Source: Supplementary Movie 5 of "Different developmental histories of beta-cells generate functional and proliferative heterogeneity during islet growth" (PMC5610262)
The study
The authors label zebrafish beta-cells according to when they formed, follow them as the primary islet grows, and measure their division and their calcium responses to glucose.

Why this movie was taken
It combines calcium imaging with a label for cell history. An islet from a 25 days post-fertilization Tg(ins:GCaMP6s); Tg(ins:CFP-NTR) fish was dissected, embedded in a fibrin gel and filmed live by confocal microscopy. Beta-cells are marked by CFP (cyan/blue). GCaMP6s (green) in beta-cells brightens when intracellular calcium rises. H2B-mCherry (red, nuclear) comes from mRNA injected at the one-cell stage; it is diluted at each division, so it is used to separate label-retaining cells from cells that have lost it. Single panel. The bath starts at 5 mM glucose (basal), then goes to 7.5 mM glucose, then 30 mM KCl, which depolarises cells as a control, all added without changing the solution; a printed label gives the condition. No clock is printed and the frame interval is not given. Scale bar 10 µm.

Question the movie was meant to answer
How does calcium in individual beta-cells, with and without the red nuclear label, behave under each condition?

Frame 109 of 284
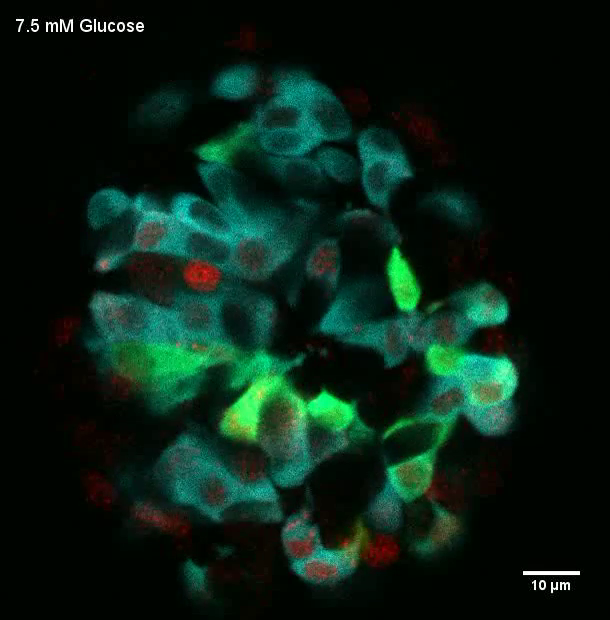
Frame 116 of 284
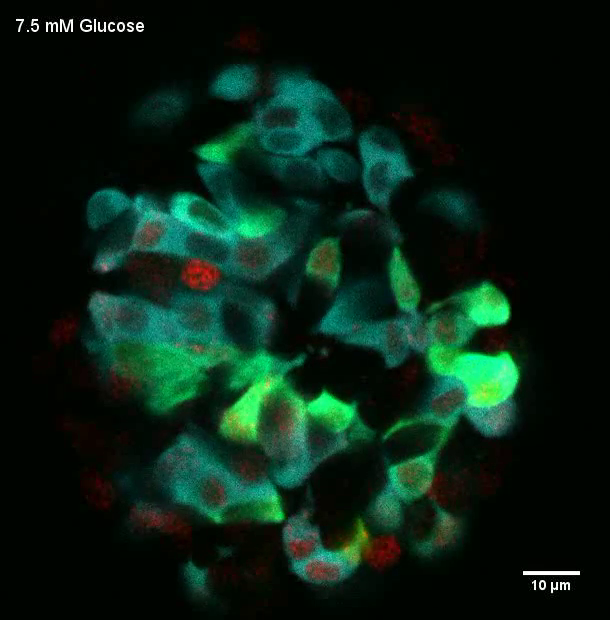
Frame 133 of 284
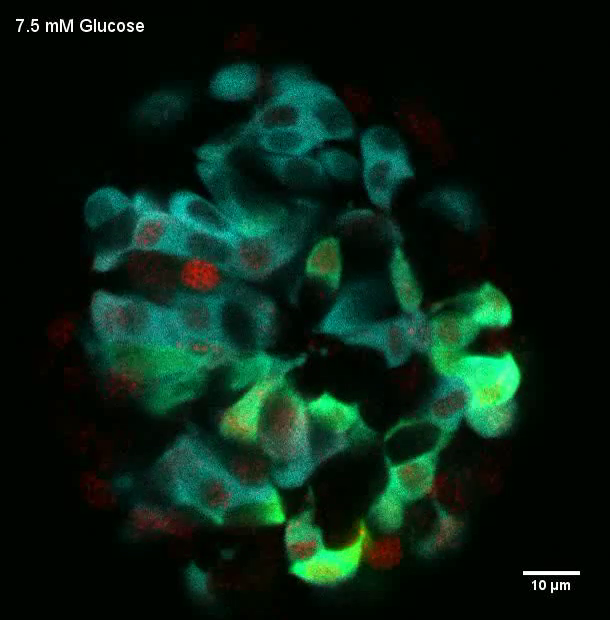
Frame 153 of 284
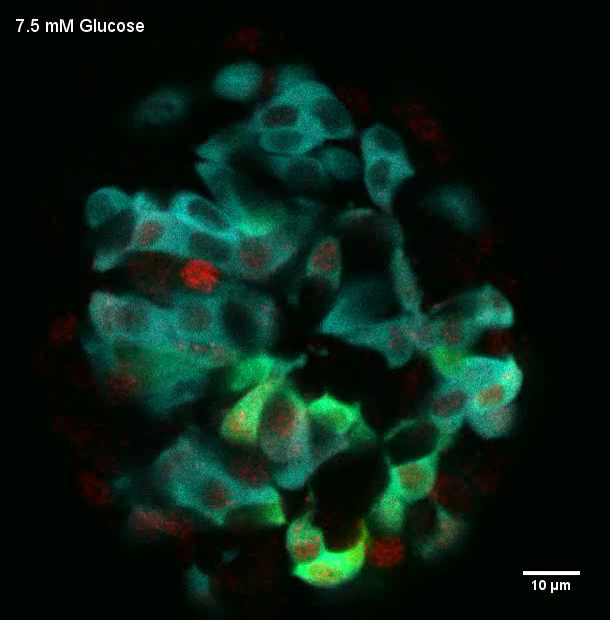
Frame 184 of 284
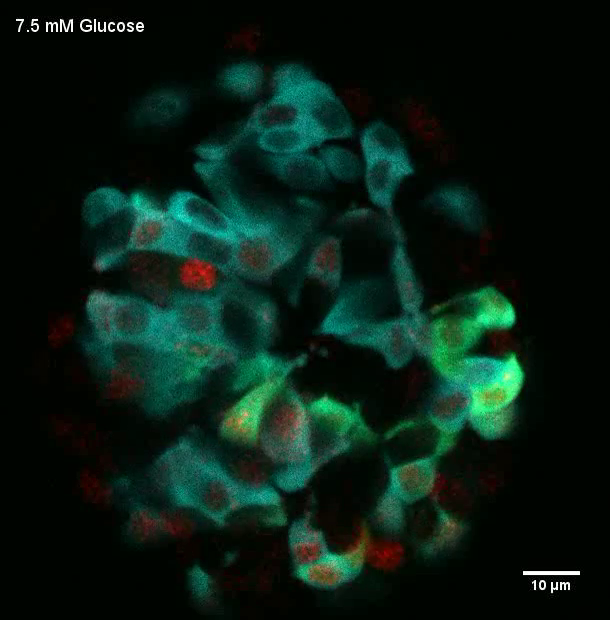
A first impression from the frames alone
Within one contact group, cells that sat out the second glucose episode give the strongest KCl rise. Frames: the large outer cell is near-maximal at about 114-133 but stays CFP-dominated at 184-219 while the labelled cell below, the tip, the round cell and the tip's neighbour refire. In KCl the same outer cell brightens early (about 257-263), and the inner labelled cell, silent in glucose, becomes bright by 275-277. The tip and its neighbour, which did refire, remain modest. This local comparison weakens a simple bath-access explanation. Inference: recent calcium activity may leave a refractory state lasting tens of frames, while rested cells recover. It also shows that membership of a coordinated group can change between episodes.

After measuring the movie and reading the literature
Resting neighbour cells and a strong potassium response
In one cluster of zebrafish insulin cells, one cell joined the first glucose burst, skipped the second and then responded strongly to potassium, but one neighbour that fired both times responded almost equally and the ranking depends on how brightness is measured, so an effect of rest is not established.

The test this claim needs, KCl given at set delays after a burst in cells that are not clipped, cannot be made from this movie or the other four. What follows is a description of one islet.

On the right flank, six touching beta-cells light up together after 7.5 mM glucose. In the second burst five of six fire again; the large outer cell does not. Its centre rises only 8-11 grey levels, with slightly more beside the firing labelled cell, as spill-over would give. In KCl it returns to a clipped 251. A further labelled inner cell, almost silent in glucose, rises late and strongly. So the skipped burst, and the change of group membership, are real.

Whether the rested cells respond most strongly depends on the measure. In raw rise the outer cell beats five of five refired neighbours; relative to its own glucose peak, four of five; as fold change, two of five; per unit CFP, one of five. The labelled cell below fired twice and is nearly equal to it, and both are clipped. The KCl period is about 33 frames, roughly 80 s if I read the Fig. 5e time bar correctly, and 16 of 34 refired segments were still rising.

Across 85 segments there is no graded link between KCl rise and burst-two size (rho -0.16, p 0.14) or cumulative activity. Grouped, never-active segments rise more than twice-active ones (1.05 vs 0.80; 24 of 34 twice-active lie below the never-active median), and this persists in the posterior half. That favours the first reader, but silent cells may simply be different cells. Among cells that did fire in burst one, the effect of burst two disappears when one spindle cell is removed. That spindle cell also skipped burst two and then responded strongly, so two of two clear skippers fit a recovery account. Segments in one islet are not independent, so p values are optimistic.

In the other movies, silent cells gain more from KCl in two of the two that have them, but active cells were mostly still high. The authors' Fig. 4a plots that contrast, and Fig. 5e shows a twice-firing cell nearly regaining its peak in KCl.

My reading is ordinary cell-to-cell heterogeneity, about 70%. The nearest opened paper, PMC6546968, reports poorly coupled neighbouring zebrafish beta-cells and variable maximum excitability. Touching cells starting eight frames apart do weaken simple bath access. Refractoriness is untested rather than disproved.

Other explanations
1. Activity-dependent depression for tens of frames (the reader's mechanism), about 12%. For: never > twice-active; 2 of 2 skipping cells recover fully; twice-active median KCl/own peak about 0.82. Against: labelled-below; 34 of 34 twice-active segments still rise; 10 of 34 exceed the never-active median; no graded relation; effect after burst-1 control depends on one cell.
2. Stable cell identity: glucose-silent cells have other channel, KATP or GCaMP properties. About 40% as a contributor to the never-vs-active contrast. For: never-active segments lie further anterior (median y 281 vs 397) and have less red (14 vs 29). Against: KCl rise does not correlate with y (0.00) or red (0.08), and the contrast persists within the posterior half. Cannot explain the outer and spindle cells, which did fire.
3. Ceiling, brightness and short recording, about 80% as a contributor to the local ranking: the rank of the outer cell moves from 5 of 5 to 1 of 5 with normalisation.
4. Focus shift or overlap: several-pixel drift, and the round cell merges with its neighbour late. Likely for the round cell; not for outer vs labelled-below.
5. Bath access alone, about 5%: onset unrelated to radius (rho 0.00), though weakly to x (0.19, p 0.07); touching cells differ by 8 frames.
6. KCl onset heterogeneity: later segments rise more (rho 0.32, p 0.003), and twice-active segments start slightly earlier (257 vs 259); this is not explained by access or history here.

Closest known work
Nearest: PMC6546968 (opened in passages): adult zebrafish islets, 87 tracked cells through glucose then KCl; close neighbours lack synchrony; maximum excitability varies, so responses are scaled to KCl. Same: cell-by-cell participation and KCl variability. Left as new: only one cell that fires with its flank group in one burst and drops out of the next, with its KCl response measured.
PMC5610262 (source, opened): same islet; plots active and KCl-only cells; not this flank or a rest comparison.
PMC6300091 (opened in passages): embryonic zebrafish beta-cells, asynchronous ex vivo, KCl as excitability control.
PMC11820133 (opened in passages): mouse islets, about 60% retention of early or highly connected cells between oscillations; changing rank in coupled islets, not skipping.
PMC9506623 (opened in passages): mouse first responders, timing consistent up to about 24 h; no KCl amplitude test found.
PMC3318893 (abstract only): zinc transients of similar size to repeated stimulation in clonal cells; different ion.

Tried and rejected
Superpixels (107) gave rho -0.37 for burst 2 vs KCl fold; rejected because CFP bleeds into green and cells are split; after correction and merging, -0.16. Partial correlation controlling position and red: -0.20, p 0.067. Time of last activity among active superpixels: rho 0.15, p 0.34, but a narrow range.
'Ep1 only' vs both: KCl/CFP 1.21 (n=6) vs 0.80, p 0.024 at threshold 0.35; 0.98 vs 0.82 at 0.2; 0.80 vs 0.81 at 0.5, so threshold-dependent. The same groups as KCl/own burst-1, 2.06 vs 0.83, p 4e-6, rejected as mostly a small-denominator effect; with burst 2/burst 1 <0.5 it is 1.15 vs 0.83 with n=3 vs 37.
Other movies: silent vs active median KCl gain 56 vs 5 (Movie 2) and 68 vs 5 (Movie 3) grey levels. This goes in the reader's direction but is confounded by active cells being already high. In Movie 1 late activity and KCl gain correlate positively (rho 0.69, n=13), in Movie 4 not at all (-0.02).
My first version said the flank reading had little support in raw units and that all cells were back near baseline well before KCl; a check shows the outer cell leads 5 of 5 in raw units, and the return to baseline was measured only for the flank cells (fr 223-229) and spindle.

